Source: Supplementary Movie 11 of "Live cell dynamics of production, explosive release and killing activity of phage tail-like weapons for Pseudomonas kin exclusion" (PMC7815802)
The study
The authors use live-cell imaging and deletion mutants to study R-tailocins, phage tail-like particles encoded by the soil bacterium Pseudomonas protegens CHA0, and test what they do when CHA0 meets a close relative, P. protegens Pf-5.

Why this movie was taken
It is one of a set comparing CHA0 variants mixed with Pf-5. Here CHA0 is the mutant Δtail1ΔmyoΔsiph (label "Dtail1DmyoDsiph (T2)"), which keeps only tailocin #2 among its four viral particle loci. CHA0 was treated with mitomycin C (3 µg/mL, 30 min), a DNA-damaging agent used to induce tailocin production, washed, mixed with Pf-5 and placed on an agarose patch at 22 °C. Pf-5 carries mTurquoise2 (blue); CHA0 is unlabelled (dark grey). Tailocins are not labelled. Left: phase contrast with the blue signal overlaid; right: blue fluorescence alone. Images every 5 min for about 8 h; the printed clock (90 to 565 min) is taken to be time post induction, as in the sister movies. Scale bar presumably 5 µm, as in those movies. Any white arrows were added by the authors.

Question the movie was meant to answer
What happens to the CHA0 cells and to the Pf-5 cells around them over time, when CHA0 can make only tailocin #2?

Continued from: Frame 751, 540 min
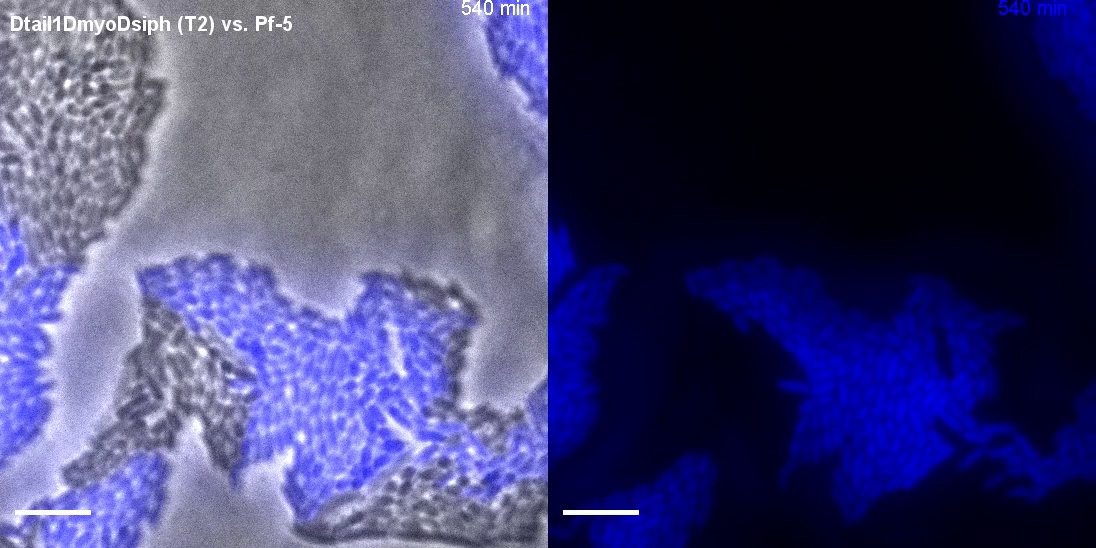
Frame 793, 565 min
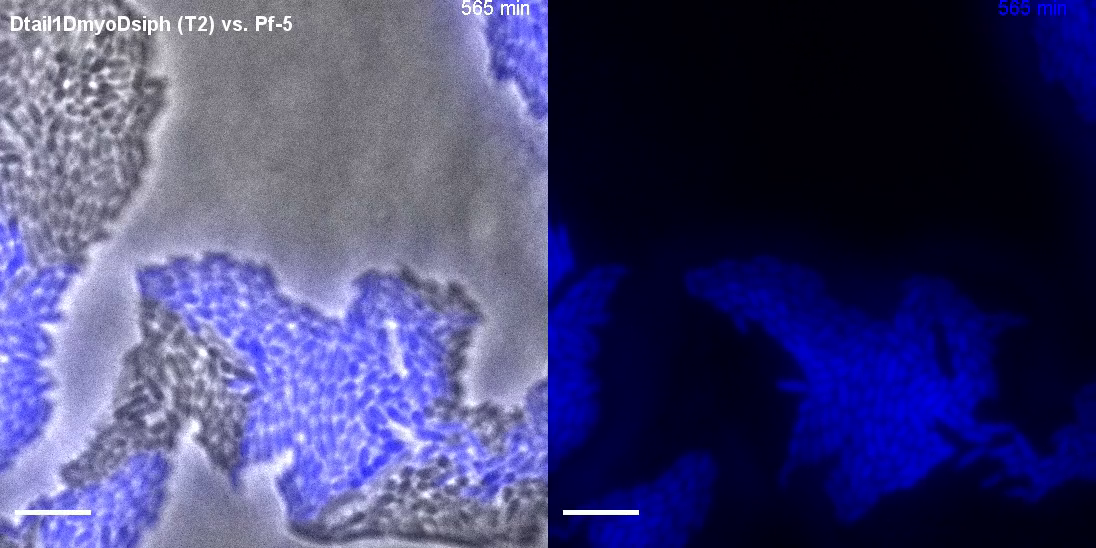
Both strains end the movie intact and growing only very slowly: over these 25 min the margins and CHA0-Pf-5 borders barely shift, and the unlabelled pocket among Pf-5 keeps nearly the same outline. Only small rearrangements are visible, such as Pf-5 rods settling around the forked gap left by the CHA0 cell that emptied at about 335-340 min. Pf-5 along every CHA0 border still keeps its rod shape and mTurquoise2.

The indistinct CHA0 rods near the strand's outer edge neither empty nor disperse. About an hour without progress makes tilting or stacking likelier than late envelope failure.

Across the movie, a minority of CHA0 cells lyse, probably through the tailocin #2 locus, while most kin survive and neighbouring Pf-5 multiplies. The strongest evidence against killing is Pf-5's growth directly against lysed producers, including the rods lining the pocket and the gap. The movie alone cannot tell resistance from too few or inactive particles. Resistance fits other work: Pf-5 carries its own tailocin #2, and extracts containing only CHA0's tailocin #2 showed no activity in spot tests (PMC9213528).

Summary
R-tailocins are contractile particles assembled inside a cell and probably released when holin and endolysin break its envelope, so release kills the producer. A freed particle can depolarise a susceptible neighbour if it recognises its surface. Here CHA0 retains only tailocin #2. From 90 to 150 min both strains at least double, but some CHA0 cells stop dividing. CHA0 cells then die singly: three in an isolated cluster fade by 210 min, as a pale cell beside Pf-5 collapses into a remnant. A cell sandwiched between Pf-5 rods empties at about 225-240 min, granular ghosts lie under the larger Pf-5 group by 265 min, and a second sandwiched cell empties at about 335-340 min. Most CHA0 survive. Living cells fill some vacated spaces, but the two among Pf-5 stay open to the end. Pf-5 beside the dead cells keeps its mTurquoise2 and rod shape and multiplies into a continuous block by 445 min. Its area nearly doubles each hour to 265 min, then rises by about 45%, 13% and 8% in successive hours. CHA0 slows as well, probably from limited nutrients or oxygen, and both creep until 565 min.

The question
The movie answers what happens clearly, but why only partly. A minority of CHA0 cells lose their dense cytoplasm, consistent with lysis driven by the tailocin #2 locus, while their kin keep dividing. Pf-5 shows no detectable killing: cells directly against lysed CHA0 retain mTurquoise2 and multiply between 210 and 385 min, which is stronger evidence than their intact appearance at 565 min. Killing would have been visible: in the sister movie where induced CHA0 keeps only tailocin #1, Pf-5 near lysing CHA0 lose mTurquoise2 one by one from about 185 min and become granular rods by 265 min. This movie does not show that particles were released, how many, or whether they were active, and lethal DNA damage could explain some CHA0 deaths. Resistance is nevertheless the best-supported explanation: Pf-5 carries tailocin #2 itself, extracts containing only CHA0's tailocin #2 showed no activity in spot tests, and Pf-5 fared no worse than its tailocin #1-resistant surface mutants against this CHA0 mutant in liquid (PMC9213528).

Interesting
First, CHA0 cells stop dividing long before they lyse, and the wait varies. Two of the three cells lysing in the isolated cluster are daughters of one early cell and did not divide again after about 100 min. Two grey rods wedged end to end among Pf-5, perhaps sisters, stayed undivided yet emptied some 100 min apart. An SOS division block with variable holin timing would explain this; the arrest is clear, the cause a guess. Lineage tracking with a tailocin #2 promoter reporter, alongside untreated and tailocin-deleted cells, would test it.

Second, dead CHA0 cells clear differently: one emptied within about five minutes, another over about 15-20 min, a remnant lingered about half an hour, and ghosts at the edge of the once-isolated cluster remained for hours. Long grey rods along the Pf-5 border never clearly emptied. This could reflect different degrees of wall digestion, or death by DNA damage rather than endolysin. I am moderately sure of the difference, since crowding and focus affect contrast. Membrane and wall dyes in endolysin mutants could separate these causes.

Third, cells shorten as growth slows: Pf-5 rods go from roughly 3 µm at 265 min to 2 µm at 325 min and about 1.5 µm at 445 min. They may divide as elongation slows, or tilt upright under crowding, as round CHA0 profiles suggest late on. The appearance is clear, the cause uncertain. Three-dimensional imaging with fresh medium supplied would distinguish them.

